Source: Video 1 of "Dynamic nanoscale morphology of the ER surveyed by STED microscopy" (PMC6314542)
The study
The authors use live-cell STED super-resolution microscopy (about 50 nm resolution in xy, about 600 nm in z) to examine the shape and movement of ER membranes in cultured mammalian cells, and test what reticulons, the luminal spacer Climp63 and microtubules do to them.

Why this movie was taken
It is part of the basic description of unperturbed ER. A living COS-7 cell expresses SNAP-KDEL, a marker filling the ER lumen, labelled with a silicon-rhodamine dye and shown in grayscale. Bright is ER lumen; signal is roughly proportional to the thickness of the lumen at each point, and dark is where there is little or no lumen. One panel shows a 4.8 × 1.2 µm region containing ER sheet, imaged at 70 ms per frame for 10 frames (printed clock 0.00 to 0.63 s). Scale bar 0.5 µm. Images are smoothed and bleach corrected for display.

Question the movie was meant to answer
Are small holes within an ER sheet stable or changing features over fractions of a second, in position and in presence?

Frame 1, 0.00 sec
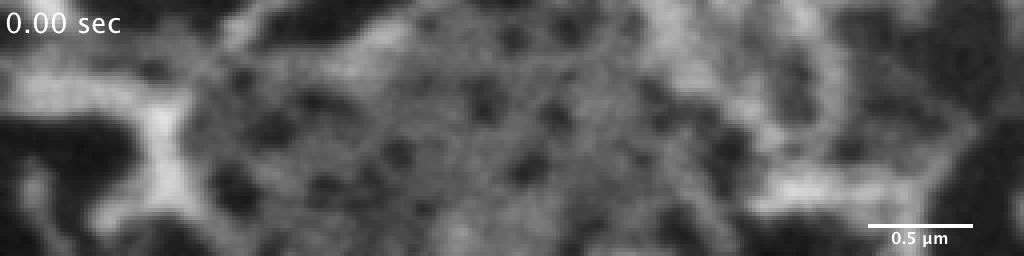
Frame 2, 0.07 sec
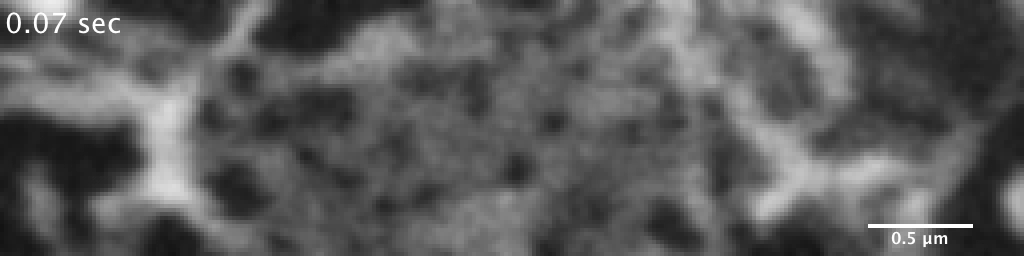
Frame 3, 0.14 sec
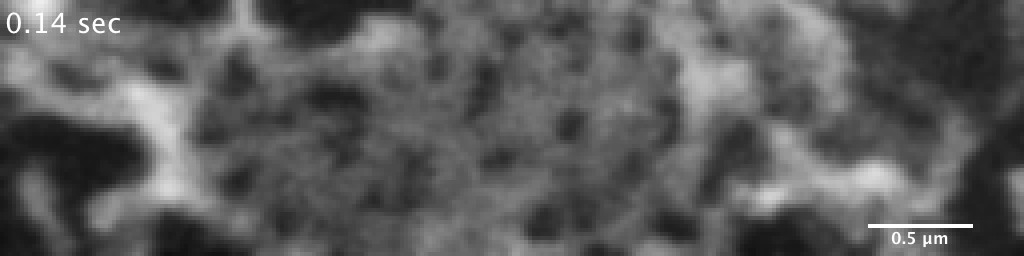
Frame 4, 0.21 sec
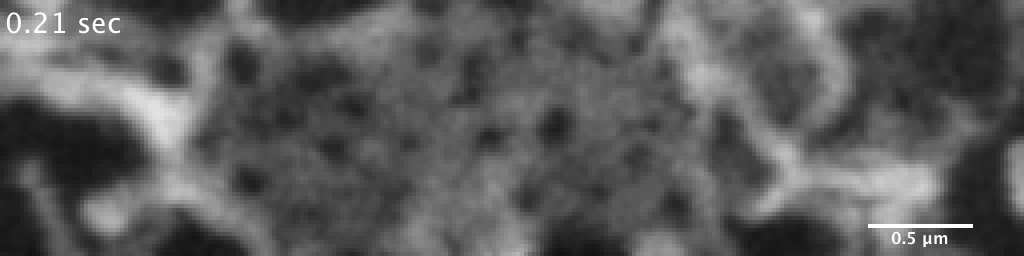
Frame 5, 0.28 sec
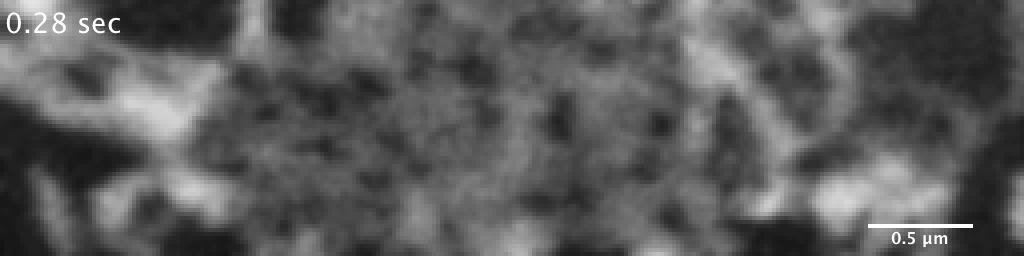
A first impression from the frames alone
Pore-poor, brighter sheet domain that outlasts the individual pores. Seen in most frames: a patch roughly 0.4-0.5 µm across in the lower centre looks brighter and carries few distinct holes. It is clearest at 0.00-0.21 s and again at 0.49-0.63 s, and less distinct between. The left third is usually dimmer and more finely mottled. The notes treat the sheet as one population of pores whose pattern decorrelates by about 0.4 s, but this regional contrast appears to last the whole movie. Inference: there may be two time scales, fast pores on a slower map of luminal depth or pore density. A domain rich in spacer or poor in reticulon could produce it, as could tilt or overlapping ER. A dim region may also simply hold many pores below the resolution limit.

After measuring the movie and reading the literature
Uneven brightness across one holey ER sheet
In one flat sheet of endoplasmic reticulum, the left side stays dimmer and more visibly holed than a lower-central area for all 0.63 seconds filmed, but the bright area grows, shifts and runs out of the picture, so it is not shown to be a separate lasting domain.

This concerns one sheet in one cell, ten frames. Three tests the claim needs cannot be run here: depth, protein colour, and a second unperturbed sheet. One that could be run came out against a lasting bright patch.

The regional difference is real. The lower-centre box is brighter than the left third in ten of ten frames, and about 1.6 times brighter above background with detected holes masked. It has fewer detected holes at all nine thresholds tried, but by anything from 1.3 to 3.2-fold.

The patch as a lasting domain is doubtful. Picking the brightest window from frames 1-5 does not find it, and that window is only 64th percentile later; picking from frames 6-10 finds it, already 94th percentile earlier. The dim left side is what holds in both directions. The bright area reaches the lower edge of the field in all ten frames, roughly doubles in area and climbs by up to 0.4 um; a deep nanohole lies in the box early on. We are probably seeing brighter sheet near the margin grow into view beside a persistently thin or perforated left side.

Two time scales are only weakly supported. The coarse map still correlates at 0.67 after 0.63 s, the pores at 0.16. Random pores simulated on a flat sheet reach 0.66 in 4 of 100 runs and never the observed strength of the mean map, so some lasting contrast is real. But a smooth surface explains 60% of the coarse variance; the remainder is matched by 11 of 100 runs, longer-lived pores match the raw decay in 33 of 100, and random pores alone reproduce the brightness/hole link.

Neither other movie shows a bright, hole-poor patch. The Climp63 sheet keeps a coarse gradient with a third of the contrast and no such link. In the U2OS iSIM movie the coarse pattern largely fades over 1-2 s, though its membrane label makes it a poor control.

The source paper already reports uniform regions beside nanoholes in one sheet, reads KDEL brightness as thickness, describes bright uniform and dimmer holed regions after nocodazole, and even brightness under Climp63 (figures 13, 18, 35). It does not follow the regional pattern in time. Related papers concern tubule nanodomains, fenestration under Climp63 acylation and luminal width.

What is left as new is small: regional contrast in one sheet outlasts the pore pattern for 0.63 s. Its cause, whether thickness, unresolved pores, overlap or protein domains, is untested.

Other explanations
1. Second ER layer, rim or tubule overlapping the lower margin within the ~600 nm z-section, about 17%. For: patch always reaches the lower edge of the field; a bright rim/tubule runs beneath it in frame 7; bright tubules surround the sheet in Fig 1H. Against: simple added light should not remove holes of a given absolute depth, yet the patch has fewer at every absolute threshold, though only 1.5-fold at the lowest. Not excluded.
2. Left side merely holds many unresolved pores at equal thickness, about 13%. For: fine contrast relative to signal is larger on the left (0.29 against 0.17). Against: nothing decisive; may be part of the best explanation.
3. Tilt or focus gradient, about 5%. For: smooth surface explains 60%. Against: absolute fine-texture SD is equal (11.7 left, 11.8 patch), so the dim side is not blurred.
4. Random pores, low-pass smoothing or bleach correction alone, about 5%. For: reproduces the hole-density/brightness correlation (observed -0.46; simulated -0.53 +/- 0.09) and the detrended decay. Against: not the size of the lasting contrast.
5. Climp63-rich or reticulon-poor domain: a possible cause beneath the best explanation, untested in this one-colour movie.

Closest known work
Nearest: PMC6314542 (source; opened): uniform beside nanohole-bearing sheet, brightness as thickness, evened by Climp63. Left as new: only that regional contrast in 1 sheet lasts at least 0.63 s while the pore pattern turns over. PMC6742417 (Gao 2019; opened, passages): STED luminal nanodomains, Climp63 with luminal maxima and RTN4a with minima; in tubules, not sheets. PMC9844198 (Nat Commun 2023; opened, passages): ZDHHC6-driven Climp63 acylation reduces fenestration and expands sheets; whole-ER change, not patches in one sheet. PMC6931119 (iScience 2019; opened, passages): Climp63 sets sheet luminal width (about 50 nm, about 30 nm on knockout) by EM; no within-sheet map. Searches returned no paper measuring how long a coarse luminal or hole-density map lasts within a sheet; they cover titles and abstracts of open papers only.

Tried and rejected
Stage drift: adjacent-frame shifts 0 to 4.4 px. Resolved holes alone: contrast survives masking. Blur of the dim side: equal fine texture. A first flat-sheet simulation gave coarse correlation near zero, but its pores were too short-lived and its pore contrast too low; replaced by better-matched ones, less favourable to the claim. Brightness/hole-density correlation as proof of coupling: random pores alone give it. The 3-fold hole-density ratio from one threshold: threshold-dependent, 1.3 to 3.2-fold. The patch as the most stable feature: failed the forward blind split; the dim left passed both. A check timed out and was rerun with fewer pixels as a check.

